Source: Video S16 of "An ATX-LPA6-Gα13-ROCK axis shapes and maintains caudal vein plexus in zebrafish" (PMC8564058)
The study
The authors use mutants and drugs in living zebrafish embryos to test what the lipid LPA, its producing enzyme autotaxin (ATX) and its receptor LPA6 do in the caudal vein plexus (CVP), a network of veins in the tail.

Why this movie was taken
A wild-type embryo was kept in the ATX inhibitor ONO-8430506 from 25 h post fertilization (hpf). At 36 hpf, anaesthetised and held in agarose, it was injected near the heart with 1 nl of OMPT (1 mM), a stable LPA analog that activates LPA6, mixed with Evans blue. Single panel, confocal, side view of the tail. Grey/white is presumably EGFP in endothelial cells (fli1:EGFP); red is presumably Evans blue, showing where the injected solution is. From dorsal to ventral the paper lists intersegmental vessels, caudal aorta and CVP. Images every 20 s for 5 min; no clock or scale bar is visible in the frames supplied.

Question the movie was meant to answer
Does the shape or size of the tail vessels change after OMPT is injected, and if so where and when relative to the dye's arrival?

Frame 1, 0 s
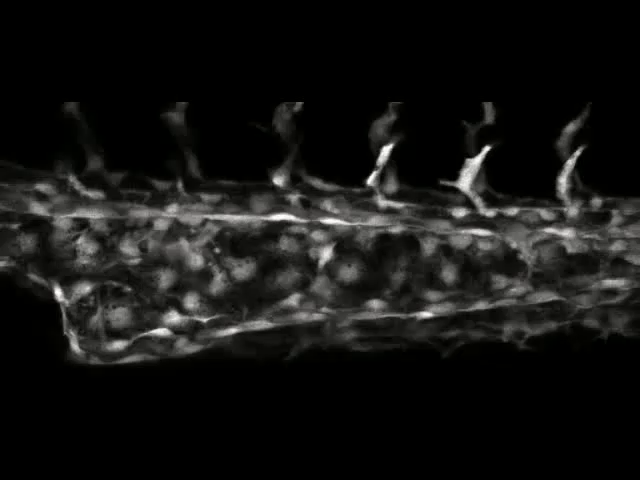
The tail circulation is a loop of endothelial tubes. Blood normally leaves the heart, runs down the caudal aorta, turns near the tail tip and returns through the caudal vein plexus (CVP), while intersegmental vessels branch dorsally between the somites. Autotaxin makes LPA from lysophosphatidylcholine. In other endothelial cells, LPA6 signals through G12/13 and Rho to raise actomyosin tension and remodel junctions, so LPA could set how taut or open these thin-walled veins are. This embryo has spent about 11 h with autotaxin blocked, so its LPA is presumably low. OMPT activates the receptor directly, bypassing the missing enzyme, and tests whether the vessels can still respond within minutes.

No Evans blue is visible yet, so this frame serves as the baseline. EGFP outlines the intersegmental vessel bases, the flat aortic wall and a deep CVP bounded ventrally by a continuous endothelial sheet. Within the plexus, rounded endothelial cell bodies, brightest where the cell is thickest, lie spread apart among large dark areas. These areas could be open lumen or the tissue gaps between channels; without dye I cannot separate them. The broad plexus would fit relaxed or poorly subdivided veins, but no untreated embryo is shown for comparison.

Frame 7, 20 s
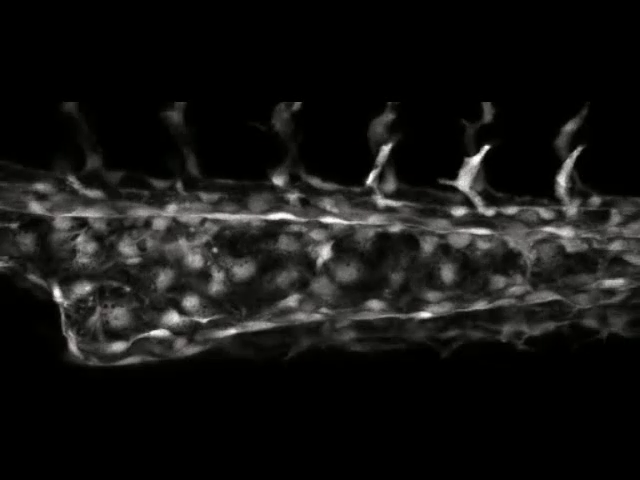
The tail vessels hold their baseline shape, so nothing here yet shows a response to OMPT. The aortic wall, the roots of the intersegmental vessels and the ventral sheet of the CVP stay in place, and the endothelial cell bodies keep their spacing around the same dark areas. The autotaxin-inhibited plexus is therefore steady over this short interval, which makes later movement easier to attribute to a real change.

A very faint Evans blue-like tint appears along the aorta and in small patches of the ventral CVP, but it flickers and fills no lumen. It could be the first diluted dye or only image noise, so I would not date arrival from it. If it is dye, endothelial cells may be meeting only trace OMPT. In cultured endothelium, Rho-driven contraction typically takes tens of seconds to minutes, so stillness now does not argue against LPA6 signalling.

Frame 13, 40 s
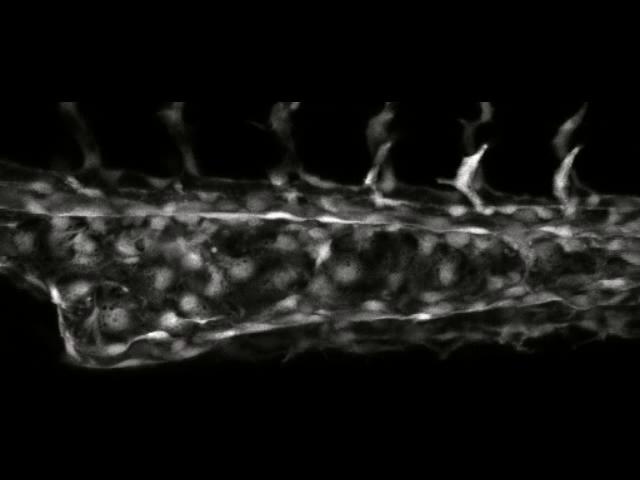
The autotaxin-inhibited plexus still shows no contraction and may be swelling very slightly. In the one new acquisition of this interval the aortic floor sits marginally more dorsally and the ventral endothelial sheet marginally more ventrally, deepening the headward plexus by about 2-3%, while the endothelial cell bodies and strands keep their neighbours around the same dark spaces. Rigid drift would move both edges the same way, though a small tilt or focus change could contribute. If LPA6-driven tension had risen across the network, I would expect those spaces to narrow or the ventral sheet to move toward the aorta, and neither happens.

One intersegmental vessel root loses EGFP brightness early in the interval, then holds steady. Its outline and attachment to the aorta remain, and its neighbours do not change with it, so a slight shift in focal depth is more likely than a vessel response.

Evans blue still fills no vessel. The faint ventral tint fades and returns without spreading, which makes noise a better explanation than arriving dye. Probably little OMPT has reached these cells, so the receptor remains untested.

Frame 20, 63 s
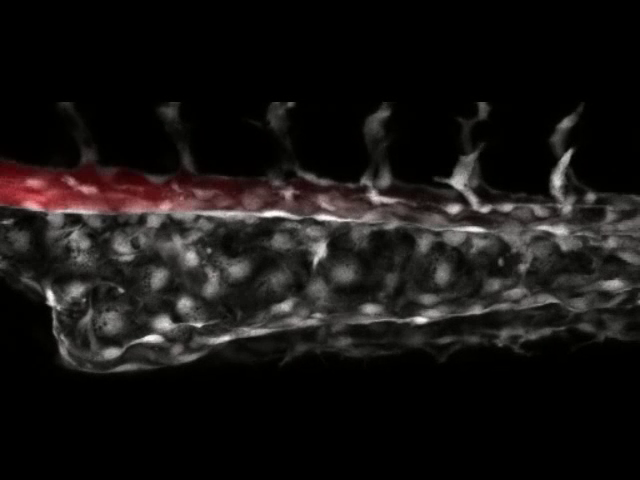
The heart has now delivered the injected bolus to the tail. Between the last two acquisitions, about 20 s apart, Evans blue fills the caudal aorta, strongest upstream and fading toward the tail tip, as expected for a front carried by arterial flow. Dye reaches the dorsal aortic wall, so the dark band there is open lumen, and it stops sharply at the aortic floor. The earlier faint ventral tint was therefore almost certainly noise.

OMPT presumably travels with the dye, so aortic endothelial cells meet it first. The CVP lies downstream and holds no clear dye, so its cells have probably received little. The plexus is not contracting but widening: its ventral sheet moves ventrally while the aortic floor moves dorsally, adding about 4-5% to its depth. The intersegmental roots move with the aorta, opposite to the ventral sheet, so drift alone does not explain this. Injected volume probably raises venous pressure and distends these thin-walled veins before the dye itself arrives, though tail tilt could contribute. The aortic roof and floor move together, so the artery shows no narrowing yet; seconds of exposure may be too short for Rho-driven contraction. This sets the time zero for the aorta, not yet for the veins.

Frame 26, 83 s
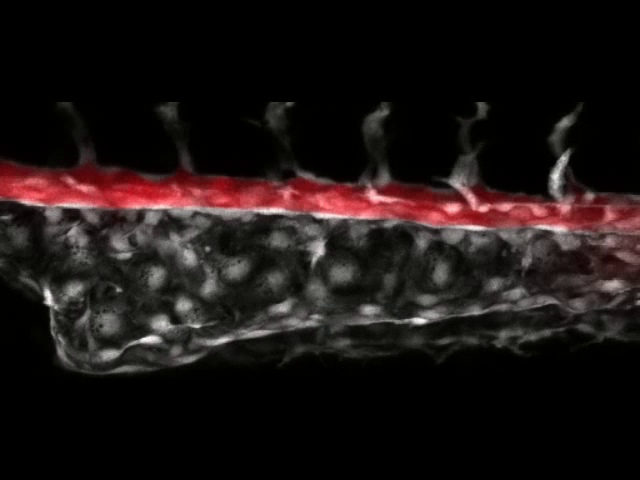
The injected bolus now fills the whole visible caudal aorta, and its leading edge has apparently turned near the tail tip. Evans blue is bright along the artery, while a fainter tint enters the tailward end of the CVP, as expected if blood enters the plexus caudally and flows back toward the heart. The tint spreads through dark spaces there, so at least some are probably open venous lumen. Most plexus endothelium upstream of the heart return remains dye-free, and the intersegmental vessels show no clear filling.

The CVP has not contracted. Its cell bodies keep their arrangement, and it deepens by a few more percent as the ventral sheet settles ventrally, so the veins still seem to be filling. The aortic floor moves dorsally while the roof stays almost still, leaving the headward aorta about a tenth narrower just after dye filled it. That could be early OMPT-induced tension, but pulse phase or the swelling vein pushing on the floor would do the same.

The vessel images update only about every 20 s, so first venous exposure falls between two acquisitions, too recent to judge venous LPA6 signalling.

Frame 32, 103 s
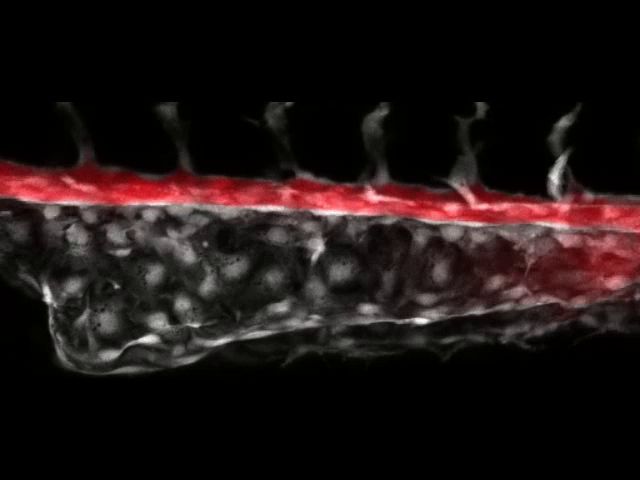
The injected bolus is now returning through the veins, and the first plexus segment to receive it may already be tightening. Evans blue is strong at the tailward end of the CVP and fades headward, as expected for a front entering from the tail tip. It spreads through connected dark spaces around the endothelial cell bodies, so these are probably broad, open lumen.

In that same segment, the ventral endothelial margin now slopes up toward the aorta, and a slender endothelial strand looks thinner. The intersegmental roots hold position, which argues against whole-tail drift. LPA6-driven Rho tension could pull the vein wall inward this way, but a local bend or focal change remains possible from one acquisition. The middle and headward plexus, with little or no dye, does the opposite: it is now about an eighth deeper than at 0 s, so swelling and tightening occur side by side, split by dye exposure.

The aortic floor shifts dorsally again while the roof barely moves, so the artery is slightly narrower. This strengthens the idea of early narrowing, though pulse phase or pressure from the swollen veins could contribute.

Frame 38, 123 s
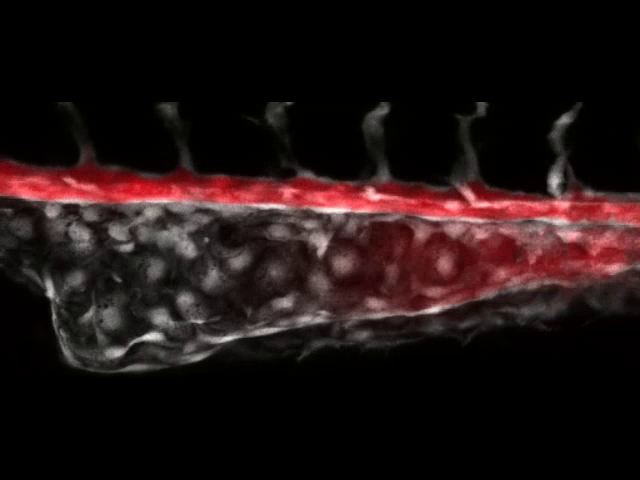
The veins are now contracting in the segment that met the injected bolus first. At the tailward end of the CVP, the ventral endothelial wall has moved clearly toward the aorta, narrowing that stretch by roughly a quarter, and the slender strand has collapsed among crowded cell bodies. The movement continues the slope seen at 103 s, making a one-off focal change unlikely. Intersegmental roots and the aortic roof stay put, arguing against drift.

Evans blue has meanwhile advanced headward to mid-plexus, filling the dark spaces around cell bodies and confirming many as lumen. Narrowing fades along the same gradient, and the undyed headward pocket keeps its depth. Plexus cells and a bright spot on the ventral wall shift slightly tailward, as if pulled toward the tightening segment.

Simple filling should widen a vein, so active tension, probably LPA6–Rho actomyosin contraction, fits better. Without a dye-only control, though, falling venous pressure remains possible. Dye stays inside the ventral wall, so no gross leak is visible.

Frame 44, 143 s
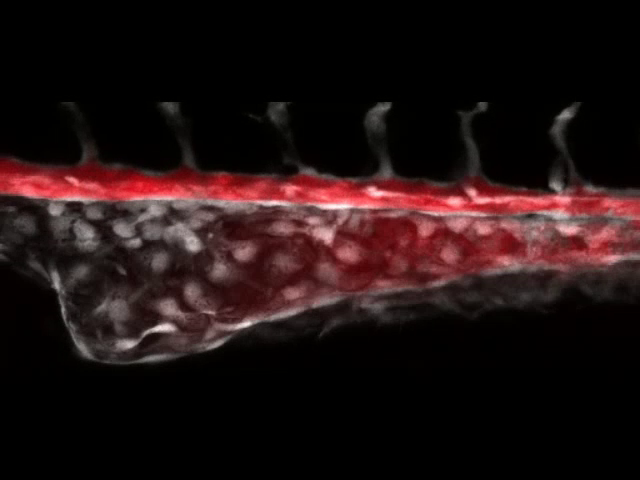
The contraction is spreading headward along the vein, following the OMPT. At the last acquisition, the mid-plexus ventral wall, flanked only by moderate dye at 123 s, has moved toward the aorta, reducing vein depth there by roughly a fifth. The tailward segment tightens further, and the tissue just ventral to the vein follows the wall inward. The aorta and intersegmental roots also rise slightly, so the tail has shifted a little, but by much less than the venous wall.

Evans blue now passes mid-plexus and faintly enters the headward pocket. Narrowing trails it by about one or two acquisitions, a lag that fits LPA6–Rho activation of actomyosin. The squeezed lumen may itself help push dye headward. The pocket stays nearly as deep, but its cell bodies and headward wall shift tailward, probably pulled by contracting neighbours through shared junctions.

Falling venous pressure should slacken these connected veins more evenly, so it fits less well, though no dye-only control excludes it. The aorta moves as a unit and keeps the calibre it had at 123 s, roughly a sixth narrower than at 83 s along much of its length. A modest arterial response therefore remains possible.

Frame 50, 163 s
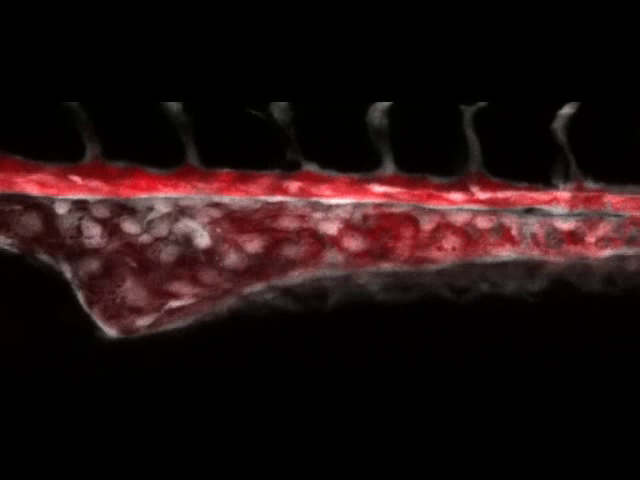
The contraction has now reached the headward pocket, the last part of the visible plexus to receive the bolus. Evans blue, only faint there at 143 s, now tints the whole pocket. At the same acquisition its depth falls by about an eighth, its headward wall moves tailward and its rounded base becomes a pointed tip. Mid-plexus narrows more, by roughly another quarter, while the tailward segment changes little, as if nearing its limit. The wave therefore still follows the order of dye arrival.

The venous walls look stretched rather than slack: the ventral margin runs straighter and the curved strand inside the pocket is straighter and thinner. This fits endothelial actomyosin tension, probably LPA6–Rho driven, passed between cells through junctions; simple deflation might leave looser folds. The pocket may be partly pulled by its neighbours, since dye and movement arrive too close together to separate. The aorta and intersegmental roots shift dorsally together without clear arterial narrowing, so the strong response remains venous.

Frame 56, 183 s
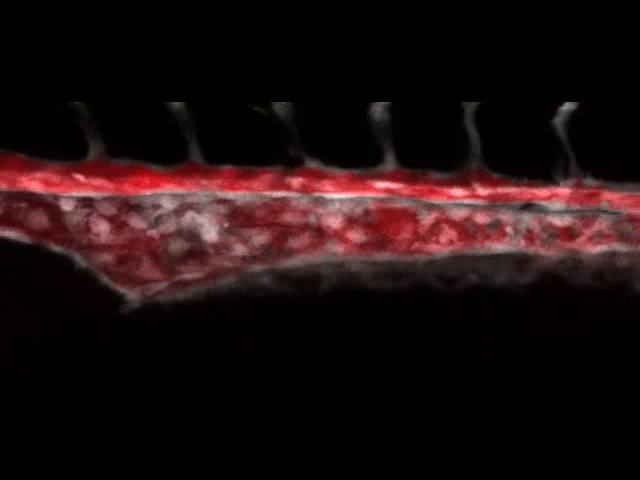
The headward pocket is now contracting hardest, about one acquisition after dye tinted all of it. Its depth falls by about a quarter in a single step, while mid-plexus and the tailward segment narrow only by about a tenth, so the wave has moved on and the early responders are slowing. Pulling by those neighbours alone would not easily explain this, so the pocket's endothelium probably generates its own tension, with LPA6-Rho actomyosin still the likeliest driver.

The ventral tip is drawn toward the aorta and tailward, leaving a small EGFP-positive tag outside it, perhaps a tether where the wall peels from surrounding tissue. Cell bodies under the aorta keep their order while those near the ventral wall crowd up against them, so the plexus is compressed rather than rearranged.

Evans blue deepens in the pocket and stays inside the wall, so dyed blood still arrives as the lumen shrinks, with no gross leak visible. The aorta again shifts slightly without clear narrowing.

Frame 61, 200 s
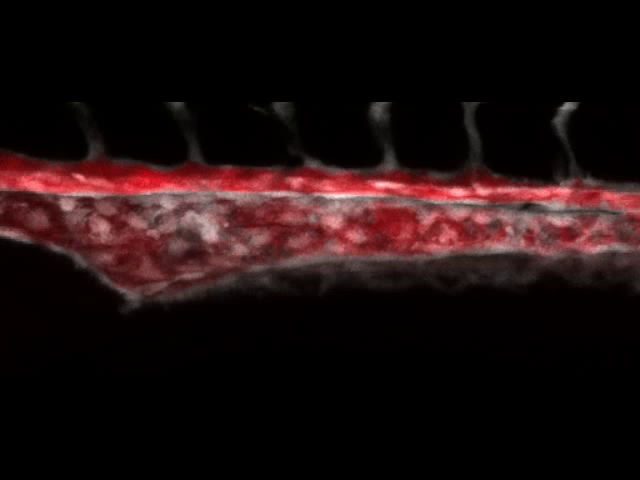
The plexus keeps the contracted shape it had at 183 s. The headward pocket, its ventral tag, the crowded endothelial cell bodies and the Evans blue pattern all match within flicker, across the aorta and surrounding tissue as well as the veins. Vessel images have been updating only about every 20 s, so this interval almost certainly repeats one acquisition rather than recording new time. It therefore doesn't show that the veins have stopped contracting, or that the circulation has stalled.

The open question is what the pocket does next. If its own LPA6-Rho actomyosin tension is still rising, it should keep shortening while the tailward segment stays near its limit. If the narrowing came mainly from a brief fall in venous pressure, the walls could re-expand as flow recovers.

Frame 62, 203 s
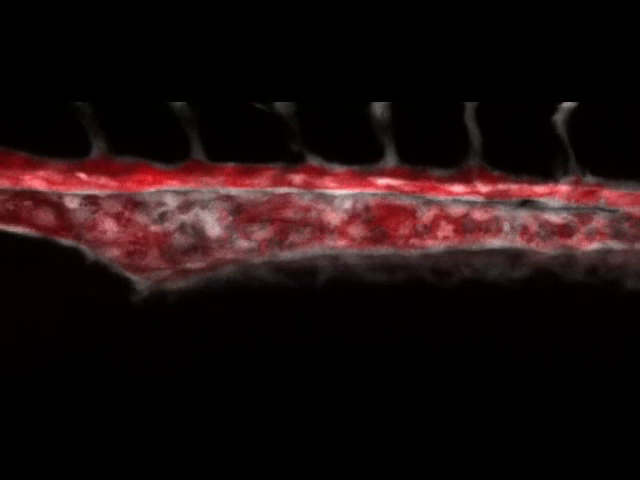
The pocket's veins are still contracting, but more slowly, and none of the narrowed vein has re-expanded. This is a new acquisition, so the change built up over about 20 s rather than 3 s. The headward pocket loses roughly another tenth of its depth, compared with about a quarter in the previous step. Its ventral tip again moves toward the aorta and tailward. Mid-plexus and the tailward segment narrow slightly, by an amount close to measurement error once the small dorsal shift shared with the aorta is removed.

The EGFP-positive tag now trails ventrally and headward, opposite to the tip's movement, which supports a stretched tether at the retreating wall. Endothelial cell bodies keep their neighbours while moving closer to the aorta, so the tissue is still being compacted rather than rearranged.

Sustained narrowing favours persistent endothelial tension, probably LPA6–Rho actomyosin, over a brief pressure drop; a lasting pressure fall remains possible. Evans blue becomes slightly stronger in the pocket and stays mostly within the ventral wall, with only a very weak tint beyond it at the tailward end.

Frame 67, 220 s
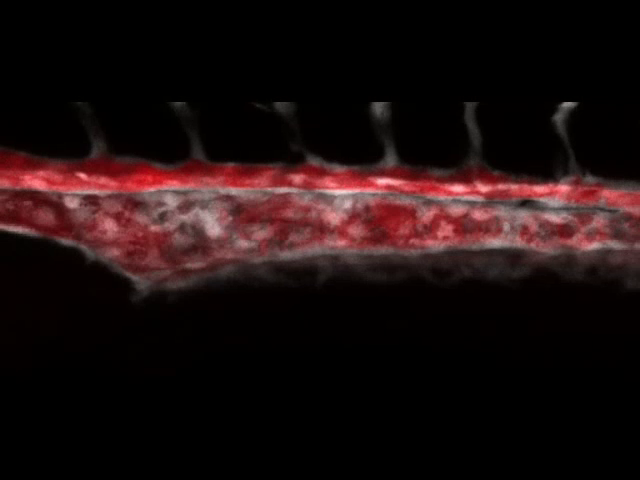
The tail vessels show no new change, and this probably isn't a pause in the biology. The contracted plexus, the pocket's ventral tip and tag, and the Evans blue pattern in both aorta and vein all match 203 s within flicker. This is again one held acquisition, and it cannot tell us whether the veins are still tightening or have reached their limit.

The held view does make one feature easier to weigh. At the tailward end, the weak Evans blue tint in the tissue just ventral to the venous wall is roughly a fifth to a third as strong as in the lumen, with no spreading plume. It could be out-of-focus dye or a slight leak. A leak would be plausible if Rho-driven tension strains endothelial junctions: in cultured human endothelium, LPA acting through LPA6 opens gaps between cells and raises permeability [PMC4657331]. A steady rise in later acquisitions would favour leakage.

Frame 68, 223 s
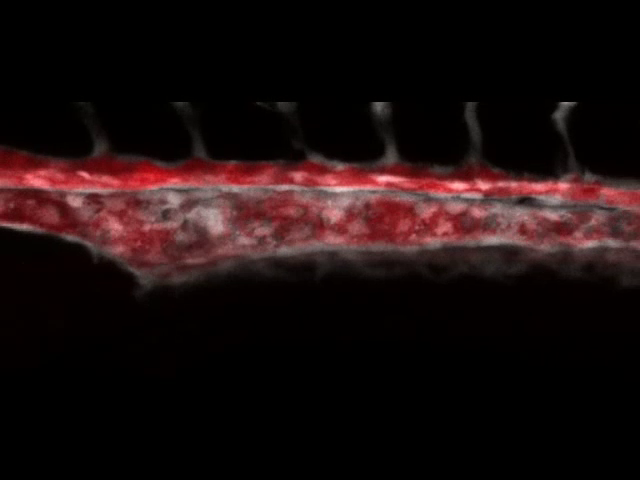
The venous contraction is approaching a plateau. In this new acquisition, about 20 s after the last, the headward pocket loses only around a twentieth of its depth beyond the small dorsal shift shared with the aorta, after steps of about a quarter and then a tenth. Its tip still moves toward the aorta and tailward, while the other segments barely narrow. Nothing re-expands, so tension, probably LPA6–Rho actomyosin, seems to be held while the compacted tissue resists further shortening.

In the tailward segment, dyed gaps between endothelial cell bodies become less distinct while the outer wall hardly moves relative to the aorta. Dye-poor blood, a focal change or tightening inner strands could each do this. The faint tint ventral to the wall doesn't clearly rise in this step, which gives no support to a rapid leak.

The bright aortic streaks persist across this real update, so they are probably mostly EGFP-positive wall cells overlying dye rather than flow markers.

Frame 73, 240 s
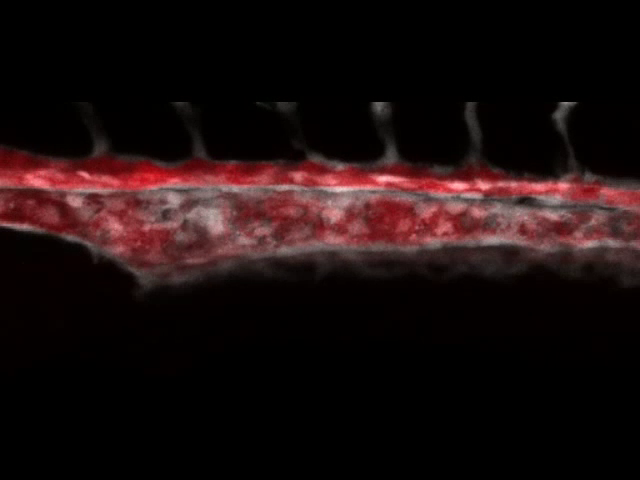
The tail vessels show no new change, because this interval again holds the acquisition seen at 223 s. The pocket's ventral tip and tag, the crowded plexus cell bodies and the dyed gaps between them all match within flicker. The veins therefore can't be said to have reached their final size; the plateau still rests on the shrinking steps between real acquisitions. The tint ventral to the tailward wall only flickers, so it adds nothing for or against a slow leak.

The held view does show that the intersegmental vessels carry no clear Evans blue beyond their roots, although the aorta beneath them has been dyed since about 63 to 83 s. At this age many such sprouts are still opening their lumens, so they are probably poorly perfused, and their endothelium may have met little OMPT from the blood. Their stable shape is thus weak evidence that they can't respond. The aorta, fully exposed, is the better comparison. It is now about a fifth to a third narrower than at the start, against about two-fifths or more in the veins, so the response looks stronger in veins but not absent from the artery.

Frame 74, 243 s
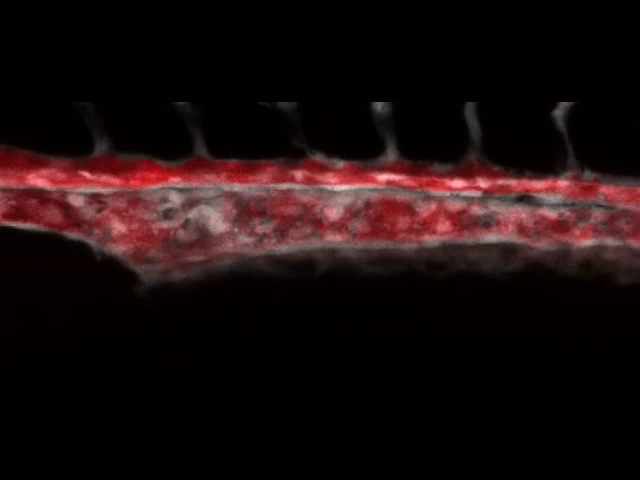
The contracted veins are holding their new calibre, with only a little shortening left in the headward pocket. In this new acquisition the pocket's ventral tip creeps again toward the aorta and tailward, by at most the small step seen at 223 s. The mid-plexus and tailward walls move dorsally together with the aorta and intersegmental roots, so their depth is essentially unchanged. None of the plexus re-expands, although the lumen still contains dye. This fits endothelial actomyosin tension, probably LPA6–Rho driven, balanced by the resistance of crowded cells and the blood pressing outward.

Inside the tailward segment, Evans blue looks stronger among cell bodies that appeared greyish and dye-poor at 223 s, so those spaces have refilled or come into focus rather than closed. Dyed lumen persists there, so the vein is narrowed but not visibly closed. The faint tint ventral to the wall also rises, by roughly a tenth. Because the lumen's dye rises with it, glare and a slow leak fit equally well.

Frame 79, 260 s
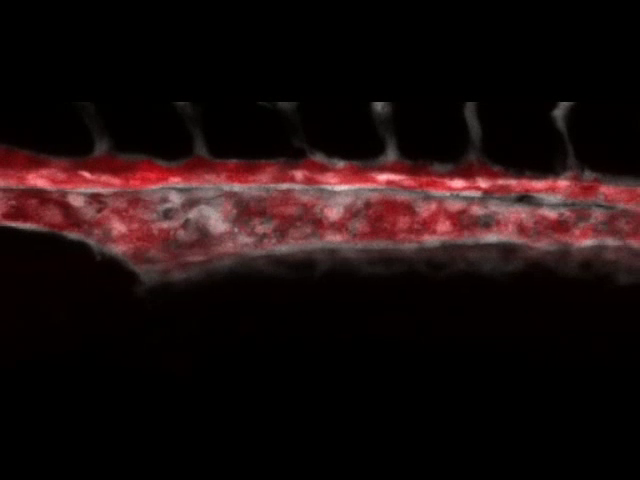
The tail vessels show no new change, because this interval again holds the acquisition seen at 243 s. The pocket's tip and tag, the narrowed venous walls and the dyed spaces between endothelial cell bodies all match within flicker. It therefore adds no time to the plateau: whether LPA6–Rho tension, still the likeliest driver, has reached balance or is still creeping depends on the next real acquisition.

The held view does show that the narrowed vein and the aorta remain separate tubes. At the tailward end, a dye-poor layer, partly EGFP-positive, still lies between the two dyed lumens, so contraction has drawn the venous wall toward the artery without visibly merging them. Small rounded spots that exclude both EGFP and Evans blue persist within the dyed vein. They are probably blood cells or tissue pillars between channels, which one held image can't distinguish. The tint ventral to the wall only flickers.

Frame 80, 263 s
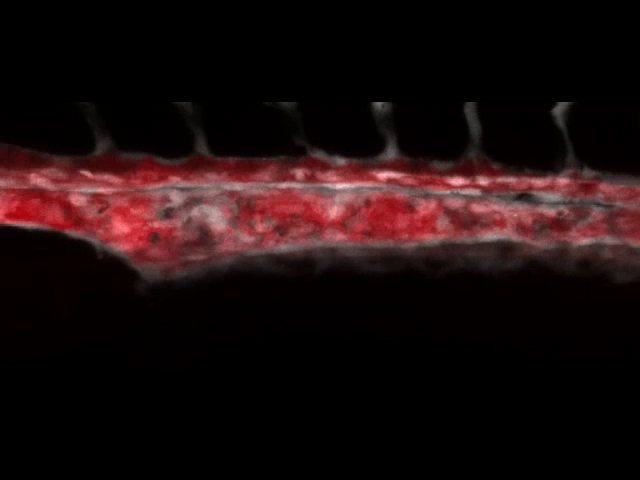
Dyed fluid still enters the narrowed veins while they hold their new calibre. In this new acquisition, Evans blue strengthens through the headward pocket and much of mid-plexus and weakens along the aorta, as expected if the concentrated part of the bolus is passing from artery to vein. The pocket's ventral tip and tag move dorsally very slightly at most, and the rest of the venous wall barely shifts.

Dye gain without re-expansion argues against simple emptying and favours maintained endothelial tension, probably LPA6–Rho actomyosin. Brighter dye reports concentration, though, not pressure, and some may be retained at the vessel wall.

A rounded dye-free spot newly appears inside the pocket, while another near its tailward end persists. The newcomer is more likely a passing blood cell, and the persistent one could be a tissue pillar. The tint ventral to the wall changes little, even beside mid-plexus where the lumen's dye rises by about a third, so it is probably not just glare from the lumen. It shows no rapid leak.

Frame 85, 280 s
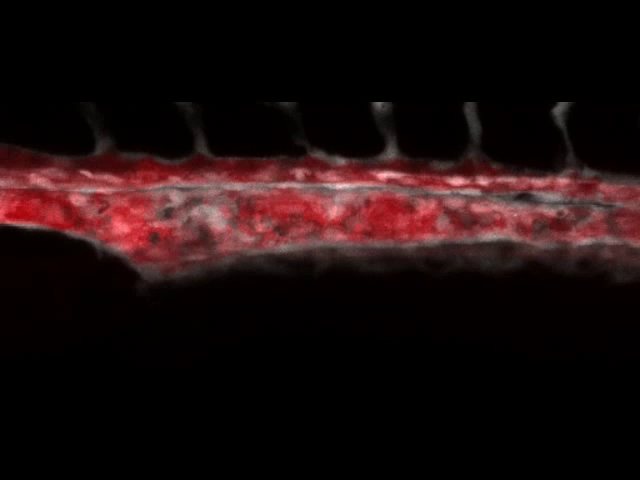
The tail vessels show no new change, because this interval holds the acquisition seen at 263 s. The pocket's tip and tag, the narrowed venous walls and the dye-free spots all match within flicker. The veins' apparent balance between endothelial tension, probably LPA6–Rho driven, and resistance to it therefore gains no extra time.

The held view does show that Evans blue is strongest in the headward and middle plexus and weaker at the tailward end, which filled first. This would fit concentrated dye moving headward toward the heart, although a more squeezed tailward lumen packed with endothelial cells would also hold less dye in the light path.

The dye gain at 263 s shows that fluid entered or redistributed, but the dye-free spots can't be followed as moving cells, so flow itself is not proved. Another real acquisition is needed to test both flow and plateau.

